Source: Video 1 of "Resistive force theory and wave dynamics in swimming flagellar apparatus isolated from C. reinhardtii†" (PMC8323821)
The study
The authors isolate the flagellar apparatus (two flagella joined at their basal bodies, without the cell) from a wall-less Chlamydomonas reinhardtii strain (SAG 83.81), reactivate it with ATP, and film it moving freely near a glass surface to study flagellar waves, coupling between the flagella and swimming.

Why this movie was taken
It shows the tracking laid over the raw data. Phase contrast, recorded at 1000 frames per second, with intensity inverted and the mean subtracted; no fluorescent marker. In such processed images the basal body appears as a bright sphere. Two panels show the same apparatus: left with a clock (0 to 798 ms) and accumulating red and blue traces, apparently of the two distal tips; right without traces, with a scale bar that appears to read 5 µm. Green lines are the tracked flagella. Axes are in pixels.

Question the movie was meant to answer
How does each flagellum move over time, how do the two beats relate, and how does the whole apparatus move?

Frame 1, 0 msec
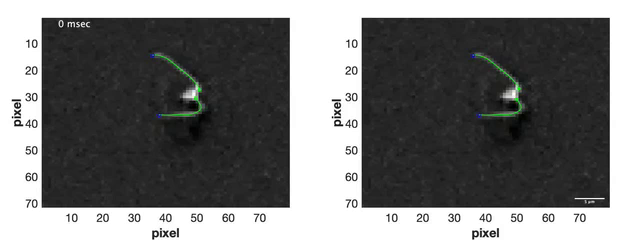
The system is the swimming machinery of Chlamydomonas without its cell: two flagella still joined at their basal bodies, the bright body between them. Each flagellum is built on an axoneme, nine doublet microtubules around a central pair. Dyneins burn the supplied ATP to slide neighbouring doublets, and because structural links and the basal anchorage restrain sliding, it becomes bending. In intact cells, bends usually start near the base and travel to the tip, and the two flagella beat as a near-mirror-image breaststroke. With the cell body gone, the movie can test how axonemal activity, basal coupling and drag from the fluid and nearby glass shape the beats and move the apparatus.

At this instant both flagella appear intact, each about 10 µm long by the scale bar, and fold toward the same side of the basal bodies, but their shapes differ. One is nearly straight, with a gentle curve near its tip; the other turns sharply close to its base and runs straight beyond. They are therefore probably at different points in the beat cycle, though different waveforms or a tilt out of focus could contribute. A single frame cannot show beat frequency, wave direction or swimming, and without an eyespot I cannot say which flagellum is cis or trans.

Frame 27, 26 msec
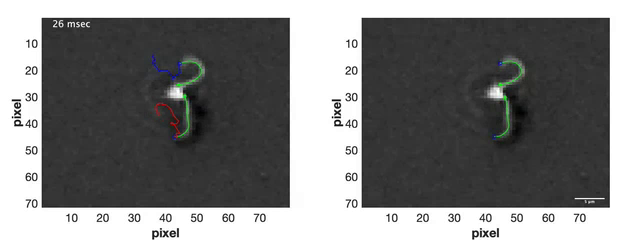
Both flagella are now in what looks like the recovery stroke, each carrying a bend from base toward tip. In the upper flagellum a bend sharpens beside the basal body by about 8–12 ms and reaches mid-length by 26 ms, drawing the tip in close before it starts outward again. The lower flagellum's bend, already near the base at the start, reaches the distal end, leaving the proximal part almost straight. This supports the phase difference suspected earlier: the lower leads by roughly 10 ms, though less than one beat cannot show whether that lag is stable.

The travelling bend implies that the zone of net dynein-driven sliding shifts along the axoneme, probably through mechanical feedback on the motors. Meanwhile the basal bodies move about 2–3 µm toward the side where the flagella lay folded, as expected when inertia is negligible and drag on the advancing flagella pushes the apparatus backward. Net swimming requires a full cycle to judge.

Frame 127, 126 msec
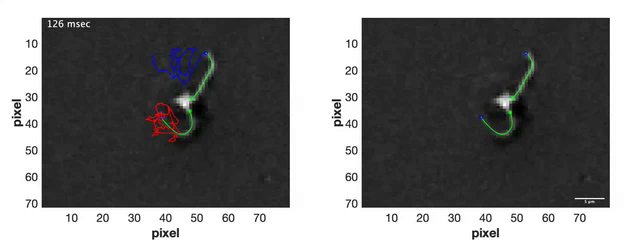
The two flagella are not phase-locked. The upper one completes about two cycles, starting to fold beside the basal bodies near 52 and 98 ms and re-extending each time, so it beats about every 45 ms (22 Hz). The lower one starts a new basal bend near 34, 72 and 108 ms, about every 37 ms (27 Hz). At the upper fold near 60 ms the lower bend sits distally, but at the fold near 108 ms it is only starting at the base. The earlier lead of roughly 10 ms has thus grown to about half a beat, and was a momentary offset in a drifting phase.

Both axonemes share ATP and buffer, so the difference probably lies within them, perhaps in dynein regulation; in reactivated cell models the trans axoneme beats 30–40% faster than the cis (PMC3973360). Basal linkage and fluid coupling seem too weak here to overcome it.

The basal bodies jerk forward about 2.3 µm by 44 ms, back over 1 µm by 66 ms and forward again by 98 ms. They end about 2 µm away, partly opposite the folded side, largely undoing the earlier backward shift. Successive upper-tip loops shift likewise, while the lower loops overlap, suggesting slow turning under unequal thrust.

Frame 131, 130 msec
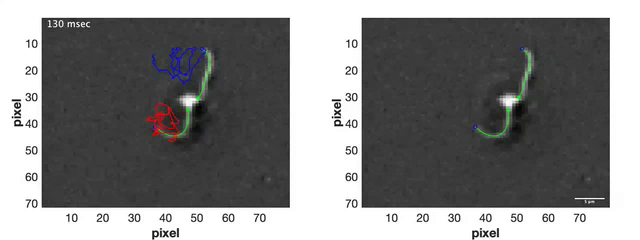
Each axoneme advances its own bend over these 4 ms. In the lower flagellum, net sliding is apparently relaxing near the base and continuing farther out: the proximal third straightens, the bend shifts about 1 µm toward the tip, and the hooked end opens. This bend began near 108 ms and now lies just beyond mid-length, so it has taken about 22 ms to get there.

The upper flagellum stays extended, but its shaft swings roughly 15° toward the folded side while its distal curve persists. Its base curves only slightly where it leaves the basal bodies, so a new recovery bend has hardly begun. The swing is therefore mostly power stroke, although a small rotation of the basal apparatus could add to it.

The basal bodies move about 0.5–1 µm away from the folded side and toward the upper flagellum as the upper shaft and lower tip move the other way. That is the recoil expected of a force-free swimmer, and 4 ms cannot show net propulsion.

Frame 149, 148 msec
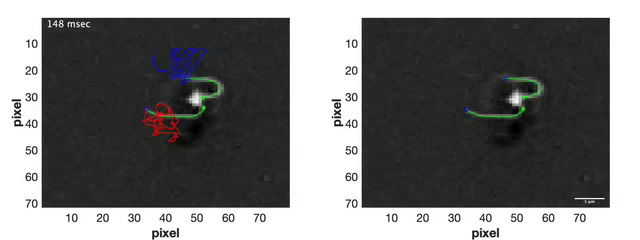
The upper axoneme folds while the lower finishes its recovery and power stroke. The proximal parts of both flagella swing in the same rotational sense by roughly 60°, but one after the other: the lower turns about 40° by 136 ms while the upper hardly turns, and the upper then turns about 60° by 142 ms as its kink forms. Rigid rotation of the basal pair would turn both at once, so active bending near each base probably dominates. Counter-rotation against the sweeping upper shaft could add a little.

The upper kink appears near 138 ms, moves outward and tightens into a hairpin by 148 ms. The lower bend reaches the tip, leaving that flagellum almost straight by about 140 ms. A new bend then starts at its base near 148–150 ms, about 42 ms after the last one. The upper flagellum now leads by about 12 ms, reversing the initial order and supporting phase drift.

The basal bodies move over 1 µm away from the folded side and about 1 µm toward the upper flagellum by 140 ms, nearly stall, then begin to slip back by 148 ms.

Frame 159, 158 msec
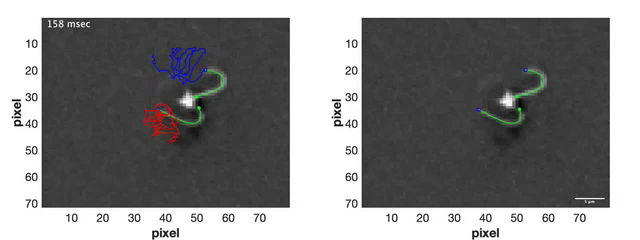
Both axonemes are in recovery together, so their drag now partly adds up. The upper bend travels about 3 µm outward, from about a third of the way along the flagellum to past mid-length (roughly 0.25–0.3 µm/ms), opening from a hairpin into a rounded arc as the shaft behind it straightens. Its tip is first drawn in, then turns outward after about 152 ms. The lower flagellum's new basal bend deepens and moves out, pulling in its tip. By 158 ms the lower bend has come close to the upper bend's position at 148 ms, so the upper leads by roughly 10–12 ms.

As the bends unroll away from the folded side, the basal bodies slip about 0.8 µm toward it and about 1.2 µm toward the lower flagellum. This step is smaller and more sideways than the first backstep, when the two recoveries overlapped more closely, so backstepping may grow with the overlap of the drifting phases.

Both proximal segments turn in the same sense, but the lower turns about 60° and the upper only 10–15°. Basal rotation can explain at most the smaller turn, so active bending dominates.

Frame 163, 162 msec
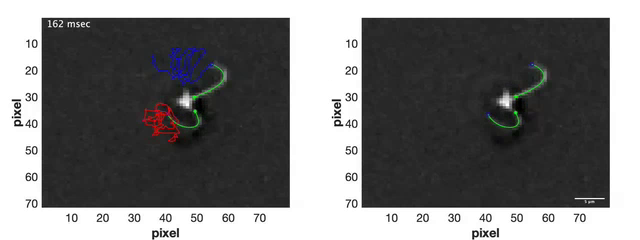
Both axonemes carry on with recovery, at different stages. The upper flagellum's bend moves roughly another 1 µm outward, and its tip swings about 1.5 µm away from the basal bodies. The shaft behind the bend remains nearly straight, as expected if net sliding in the proximal axoneme has largely relaxed while the active zone moves distally.

The lower flagellum is still folding: its tip is drawn in by about 1.5 µm, and its hook broadens into a rounded C as curvature spreads along the shaft. The upper tip was drawn in this way before turning outward near 152 ms, so the roughly 10 ms lag still fits. The lower tracked line also shortens by over 1 µm, although an axoneme cannot shrink in milliseconds, so its tip has probably tilted out of focus or been missed, and the inward motion may be overestimated.

The basal bodies shift at most 0.5 µm toward the folded side, too little to tell whether the backward slip is slowing.

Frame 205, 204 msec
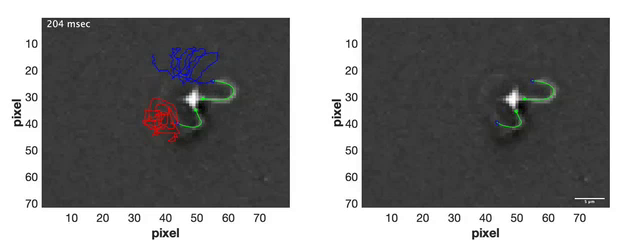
The two flagella now complete a power stroke and enter the next recovery nearly in step, which drives the apparatus forward and then part of the way back. As both shafts extend and sweep toward the folded side (about 168–184 ms), the basal bodies advance roughly 3–3.5 µm the other way. They pause near 186–190 ms as the strokes end, then slip back about 2–2.5 µm as both axonemes fold. Over this near-cycle the gain is only about 1 µm.

The lower flagellum starts its new basal bend near 190 ms, and its bend passes mid-length about 40 ms after the previous one. It thus beats slightly slower than when it led, at about 37 ms. The upper bend passes mid-length near 201 ms, only about 4 ms before the lower, so its lead has shrunk from 12 ms. The phases are still drifting, but perhaps more slowly, which could reflect weak coupling; intact cells, by comparison, alternate long synchrony with slips (PMC3973360).

The lower traced length recovers by 168 ms and shortens again at this fold, supporting tilt or a missed tip.

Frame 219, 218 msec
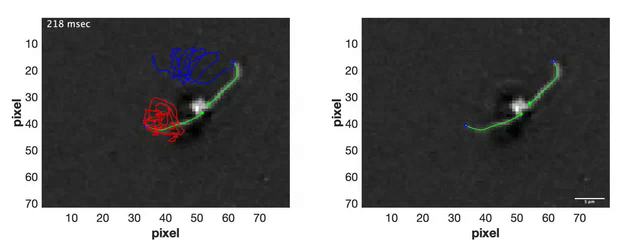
Both axonemes finish recovery and start the next power stroke, pushing the basal bodies forward again. The upper flagellum's bend moves out to its tip region by 218 ms, leaving a straight shaft, while the lower flagellum's hook opens by about 206–208 ms. The proximal shafts then swing toward the folded side in opposite rotational senses, roughly 50° for the upper and 70° for the lower. This cannot be mainly rigid basal rotation, so dynein-driven bending near each base probably dominates.

The basal bodies barely move until about 210 ms, then advance nearly 2 µm away from the folded side with almost no sideways shift, the recoil expected when two opposed shafts sweep together.

The lower flagellum is now slightly further through its stroke, so the upper's earlier lead has gone and the phase drift has carried through synchrony. The lower traced length returns to about 10 µm by 214–216 ms, again suggesting a hidden tip, so the timing of this overtaking is uncertain.

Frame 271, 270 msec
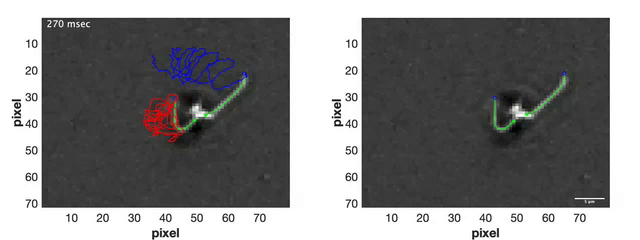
The lower axoneme runs ahead of the upper, so their near-synchrony was only a passing stage of the drift. The upper flagellum completes slightly more than one beat in 52 ms: it folds beside the basal bodies by about 236 ms, 46–48 ms after its previous fold (about 21 Hz), and sends that bend to its tip by 260 ms. In the same time the lower one finishes one recovery, is extended at 252 ms and is folding again by 260–270 ms. Its bends pass mid-length about 36 ms apart, slightly faster than in the previous beats. The lower one led by under 10 ms at 236 ms; by 270 ms it is folded while the upper is extended.

The basal bodies move forward about 1.5 µm by 228 ms, slip back about 2–2.5 µm as both recoveries overlap, then regain about 2 µm, ending roughly 1 µm ahead. The lower traced length shortens early in both folds, suggesting out-of-plane motion or a missed tip at that beat phase.

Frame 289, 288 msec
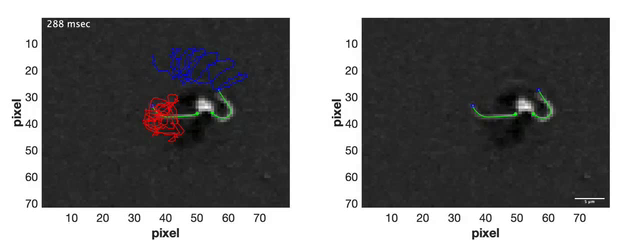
The two axonemes are about 16 ms apart: the upper flagellum starts recovery as the lower nears the end of its own. By 288 ms the upper resembles the lower at 270 ms. Its shaft stays extended until about 276 ms, kinks beside the basal bodies by 280 ms and tightens into a hairpin by 288 ms, about 46–48 ms after the previous fold, so it keeps beating at roughly 21–22 Hz. The lower bend travels about 4 µm to the distal end (0.2–0.25 µm/ms) as the proximal shaft straightens, much as in earlier recoveries.

Both proximal segments turn in the same sense while the upper distal shaft sweeps the opposite way. Torque on that shaft could counter-rotate the base. However, two mirror-image beats nearly half a cycle apart swing in the same rotational sense through active bending alone, so the turn is weak evidence for basal rotation. The apparatus has meanwhile reoriented: the flagella named upper and lower now lie on opposite lateral sides.

The basal bodies slip about 1 µm toward the folded side and about 1.5 µm toward the upper flagellum. The sideways step is the larger one because only one flagellum at a time is sweeping strongly.

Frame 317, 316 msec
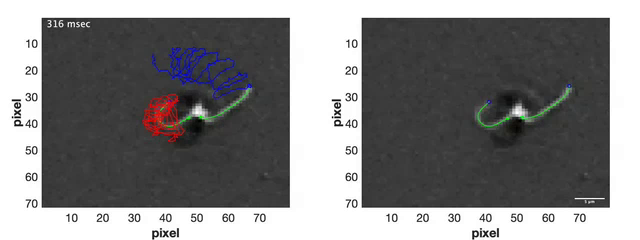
The axonemes are about half a beat apart: the upper one completes recovery while the lower starts another. The upper hairpin unrolls into an arc and runs to the tip region by about 308 ms, covering 4–5 µm in 20 ms; its extended shaft then swings toward the folded side, starting the power stroke. The lower axoneme kinks beside the basal bodies at 296–298 ms, about 35 ms after its previous fold. That bend deepens, then moves outward, some 19 ms behind the upper's.

This fold mirrors the upper's at 280–288 ms. As the lower distal shaft sweeps inward, the tracked attachment points tilt the opposite way by some 40–55° until 302 ms, then level out by 312 ms. The proximal segments do not turn that far together, so the tilt overstates any torque-driven counter-rotation. It largely reverses, leaving little net reorientation here.

The basal bodies rock about 2 µm toward the lower flagellum by 302–306 ms, then return partway, while advancing under 1 µm. With one axoneme recovering as the other drives, the sideways forces no longer cancel.

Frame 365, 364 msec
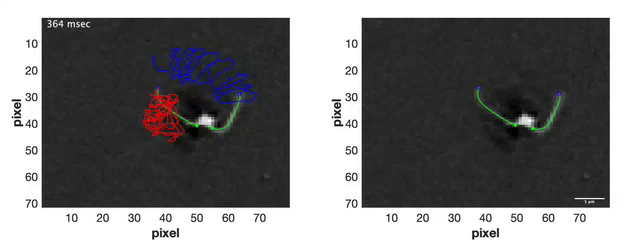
The two axonemes now beat almost in alternation and hold it for about a beat. The upper flagellum is a hairpin at 332 ms while the lower is extended; by 348 ms the lower is folded and the upper nearly straight. The upper starts another proximal bend by 364 ms, and its last two cycles took about 42–44 ms. The lower takes about 38–40 ms, so it gains only a few milliseconds. The narrower frequency gap explains this slow phase drift; coupling or spontaneous variation in dynein activity could have produced it.

With recoveries staggered, the basal bodies slip back only about 0.5 µm, supporting the idea that overlapping recoveries cause the larger backsteps. Instead they rock 1.5–2 µm side to side, then advance about 2 µm after 348 ms as both shafts drive toward the folded side. The tracked attachments tilt some 50° by 340 ms and level by 356 ms, repeating the earlier self-cancelling tilt. As before, alternating beats swing both bases in one sense, so this does not prove rigid rotation.

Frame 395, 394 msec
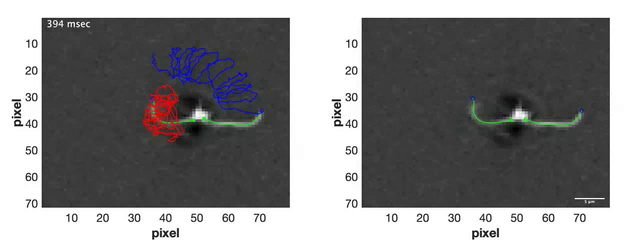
The two axonemes drift back from near-alternation into overlapping recoveries, and the backstep returns. The upper flagellum folds into a hairpin by about 374 ms and sends that bend roughly 4 µm to its distal end by 394 ms, again about 0.2 µm/ms. The lower one stays extended until 374 ms, hooks near its base at 380–384 ms and by 394 ms carries its bend well outward. Their lag has thus shrunk from about 17 ms to roughly 11 ms, as the upper's last beat took about 43 ms and the lower's about 37 ms.

The basal bodies slip about 1.5 µm toward the folded side, mostly between 368 and 384 ms, and a similar distance toward the lower flagellum, then nearly stall. This strengthens the link between overlapping recoveries and backsteps.

The basal attachments tilt about 40° and level again. The two proximal segments swing in opposite senses, however, so active bending near each base probably dominates over rigid rotation.

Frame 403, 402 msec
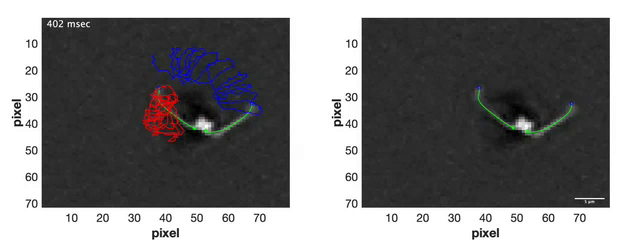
Both axonemes enter the power stroke almost together, briefly producing a near-mirror-image breaststroke that drives the apparatus forward, although the upper is still about 11 ms ahead in its beat. After 396 ms the two proximal shafts swing toward the folded side in opposite rotational senses, by roughly 40° in the lower flagellum and 20–30° in the upper. This cannot be mainly rigid basal rotation, so active bending near each base probably dominates. The basal bodies advance about 1.8 µm the other way and drift about 1 µm toward the upper flagellum, so the sideways forces cancel only in part. Overlapping strokes thus add thrust, just as overlapping recoveries add backstep.

The lower flagellum's bend still moves about 1–1.5 µm toward its tip during this swing, so the proximal axoneme begins the power stroke before its distal part finishes recovery. The upper flagellum curves more sharply near its base from 398 ms. This may be its next recovery bend, due around 406 ms from its last beats of 42–44 ms, but a roughly 20° tilt of the basal attachments could contribute.

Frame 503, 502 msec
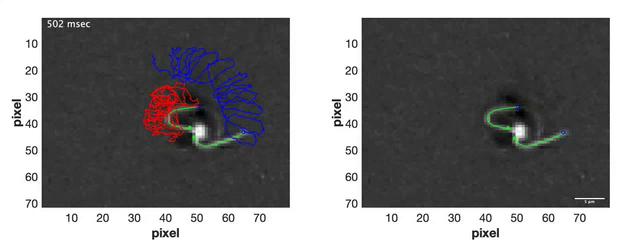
The lower axoneme overtakes the upper. The upper flagellum's sharp basal curve was indeed its next recovery bend: it becomes a deep loop by 420 ms, nears the tip by 436 ms, and the sequence repeats about 46 ms later, at 468 and 484 ms (about 22 Hz). The lower flagellum repeats faster, every 34–42 ms, but unevenly: its slowest beat falls as the two come into step. The upper leads by about 5 ms at 420 ms, both recover together around 468 ms, and by 502 ms the lower is a hairpin as the upper only begins to fold.

Two shared recoveries throw the basal bodies back over 2 µm each, by 428 and by 472 ms, and two shared power strokes drive them forward about 3 µm and 2.5 µm, by 450 and by 492 ms. The net gain is under 2 µm. Successive upper-tip loops keep marching around them, so basal tilts do not fully cancel. The apparatus turns toward its faster flagellum; perhaps the upper's waveform gives more torque per beat.

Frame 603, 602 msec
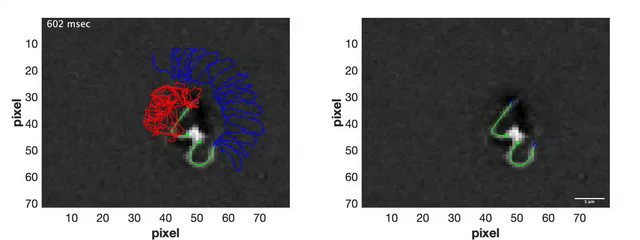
The two axonemes move from one lag to its opposite, through alternation: the lower first leads by about 11 ms and finally trails by about as much. The lower flagellum's bends pass mid-length near 503, 537 and 574 ms and it folds again by 602 ms, its interval lengthening from 34 toward 40 ms. The upper repeats the same hooked shape at 520 and about 565 ms and extends at 536 and 584 ms, a beat of about 44 ms. They alternate at 536–552 ms, extend together near 584 ms, and by 602 ms the upper leads into a shared recovery. The frequency gap narrows late in this interval, so the drift slows; weak coupling or spontaneous slowing could explain it.

While the beats alternate the basal bodies mainly rock, about 1–2 µm from side to side with axial steps of about 1 µm or less. They then advance about 1.5 µm by 590 ms as the power strokes overlap, and slip back roughly 1 µm, netting about 1 µm. Upper-tip loops march by about 1.5 µm per beat, so turning toward the faster flagellum continues.

At 584 ms the lower axoneme visibly extends beyond its tracked tip, so missed tips explain at least some apparent shortening.

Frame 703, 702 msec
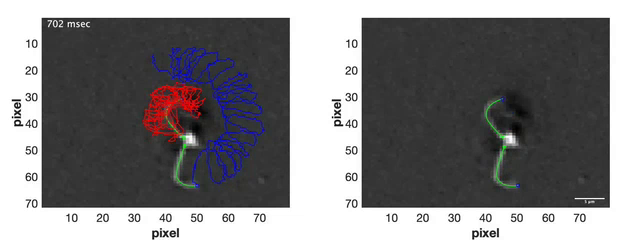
The two axonemes close the remaining gap and fall nearly into step because the faster lower one slows (names refer to starting positions). The upper flagellum beats steadily about every 44–45 ms, its bends passing mid-length near 603, 647 and 691 ms. The lower takes about 43 ms between its bends near 614 and 657 ms, its slowest beat so far, and about 39 ms for the next. The upper's lead therefore stays near 10 ms until about 660 ms, then shrinks to about 5 ms by 692 ms. Both extend at 668 ms and recover together by 702 ms. Earlier slow lower beats, at 126–205 and 427–469 ms, also came with the upper leading or level, so weak basal or fluid coupling may favour this phase; chance slowing remains possible.

The basal bodies advance about 2 µm by 634 ms, slip back nearly as far in the shared recovery, advance about 3 µm by 676 ms, then lose over 2 µm, netting under 1 µm. The upper flagellum's tip loops still shift in the same sense, so the apparatus keeps turning.

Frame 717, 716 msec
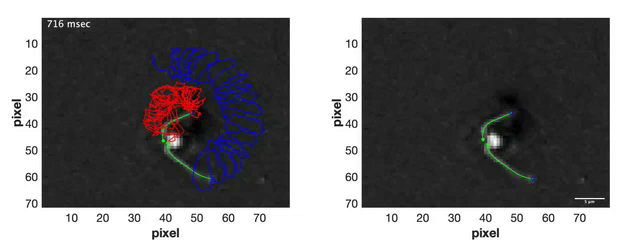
Both axonemes leave the shared recovery and drive a nearly simultaneous power stroke, pushing the basal bodies nearly 3 µm away from the folded side, fastest around 708–712 ms and slowing by 716 ms. The upper flagellum's bend reaches its tip as the shaft behind it swings roughly 45° toward the folded side. The lower flagellum's C opens by 708 ms, then its shaft sweeps about 65° inward in the opposite rotational sense. As at 396–402 ms, the opposed swings favour active bending and combined thrust over rigid rotation.

From 712 ms the lower axoneme curves more beside the basal bodies. If this is its next recovery bend, it comes about 38–40 ms after the previous one, a typical interval for this flagellum. The lower would then enter recovery slightly ahead of the upper, so the hold on their phase was weak. The attachments also seem to tilt, but the lower's tracked base jumps by over 1 µm at 710 ms, so that tilt is unreliable. Its traced length also drops by over 2 µm at 712 ms, again probably because a tip or base was missed.

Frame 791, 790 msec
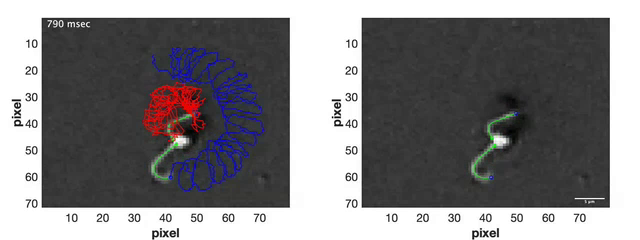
The lower axoneme is back at its faster beat, so the two slip from shared recovery into near-alternation. The increasing basal curve at 716 ms was indeed its next recovery bend: that bend is near the tip by 740 ms, and similar basal kinks return at about 750 and 786 ms, 35–36 ms apart. The upper flagellum folds at about 728 and 774 ms, a beat of about 45 ms. The lower therefore leads by about 4 ms near 736 ms and by about 15 ms one beat later, so any locking was weak.

The basal bodies slip back about 2–2.5 µm while recoveries overlap (716–740 ms) and regain about 2.4 µm by 760 ms. Once recoveries are staggered they lose only about 1.3 µm but rock over 1 µm sideways, again linking overlap to backsteps.

The upper flagellum's tip loops shift another 2.5–3 µm per beat and now span roughly half a turn, while the lower's stay crowded near the arc's centre. The apparatus thus circles toward its faster flagellum. The slower one swings its bends through about 15% more curvature and its tip sweeps wider loops, so it probably delivers more net torque, though wall drag or an asymmetric basal angle could contribute.

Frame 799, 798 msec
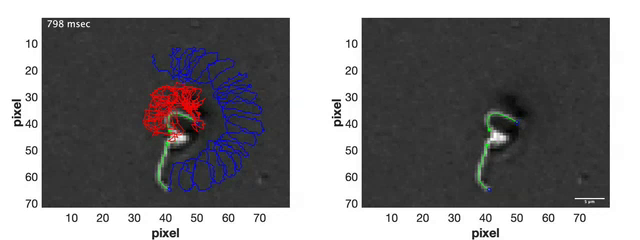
The two axonemes end the movie in different halves of the beat: the upper (named by starting position) finishes recovery and begins its power stroke while the lower folds into recovery. The upper flagellum's bend moves into its distal end, its tip extends outward by about 2 µm, and its shaft straightens and swings roughly 30° toward the folded side. The lower's basal kink was indeed a recovery bend: its turn sharpens from about 75° to over 110° as the distal shaft sweeps inward.

With one flagellum driving and the other recovering, the basal bodies shift under 1 µm, obliquely forward and toward the lower flagellum, and do not backstep. Basal counter-rotation may add to the upper's swing, but the lower's proximal segment barely turns and one tracked base jumps, so active bending probably dominates.

Across the movie, weakly coupled axonemes beating at about 22 and 27 Hz drift in phase, rocking the apparatus along a curved path toward its faster flagellum.

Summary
Two Chlamydomonas flagella, joined only at their basal bodies, beat with added ATP and swim without a cell. In each beat a bend forms near the base and runs tipward at about 0.2–0.25 µm/ms (recovery), then the extended shaft sweeps toward the folded side (power stroke). Dynein-driven sliding, restrained within the axoneme, is the known source of such bending. The initially upper flagellum repeated every 41–49 ms (mean 45 ms, 22 Hz) and the lower every 34–43 ms (mean 38 ms, 27 Hz). The lower therefore gained over three beats in 798 ms, passing through near-synchrony about every 240 ms (near 205, 425–470 and 690–740 ms) and alternation between (near 86, 312 and 537 ms). With negligible inertia, the apparatus rocked about once per upper beat: backsteps reached 2–2.7 µm when recoveries overlapped but only 0.5–1 µm in alternation, when it rocked sideways instead. Over 798 ms it turned by about 200° and the basal bodies ended roughly 9 µm from their start, on a curved path bending toward the faster flagellum.

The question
The movie answers this largely. Individual motion is clear: travelling bends are well resolved at 130–162 and 270–316 ms, though missed or tilted tips (584 ms) weaken some lengths and timings. The beats are related by drifting phase rather than a fixed lag: one flagellum is folded and the other extended at 536 ms, and both recover together at 468 and 692 ms. Whole-apparatus motion is also clear in the plane: back-and-forth steps whose size follows the overlap of the two recoveries, on a curved path with the upper flagellum's tip loops spanning roughly half a turn. One apparatus with no perturbation cannot show whether basal linkage, fluid or glass sets the weak coupling and turning, nor which flagellum is cis or trans. In reactivated cell models the trans axoneme beats 30–40% faster (PMC3973360), so the lower may be trans.

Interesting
The apparatus turns toward its faster flagellum. The slower one swings through about 15% more curvature and its tip sweeps a larger loop, so it may deliver more net torque per beat. In two of the study's model movies, a frequency difference alone turned the model toward its slower flagellum, whereas giving the slower one the larger swing turned it toward the faster. The turn is certain, its cause probable. Swapping the measured waveforms in such a model could test it.

The faster flagellum does not keep an even pace: its beats average 36 ms when it leads by up to half a cycle and 39 ms when the upper leads, over three passages of the drift. The upper shows no clear dependence. Weak coupling that slows the faster axoneme without locking it would do this. Confidence is moderate, with about 20 beats from one apparatus. Long recordings, single axonemes and apparatuses with weakened distal striated fibres could test it.

The tracked attachments sometimes tilted 40–50° as one distal shaft swept the opposite way (about 302 and 340 ms), then levelled. This could be torque-driven rocking, but the two proximal segments did not turn together as a rigid base requires, and alternating mirror-image beats swing both bases in one sense anyway. Confidence in true basal rotation is low. Marking both basal bodies at higher resolution would separate rotation from bending.

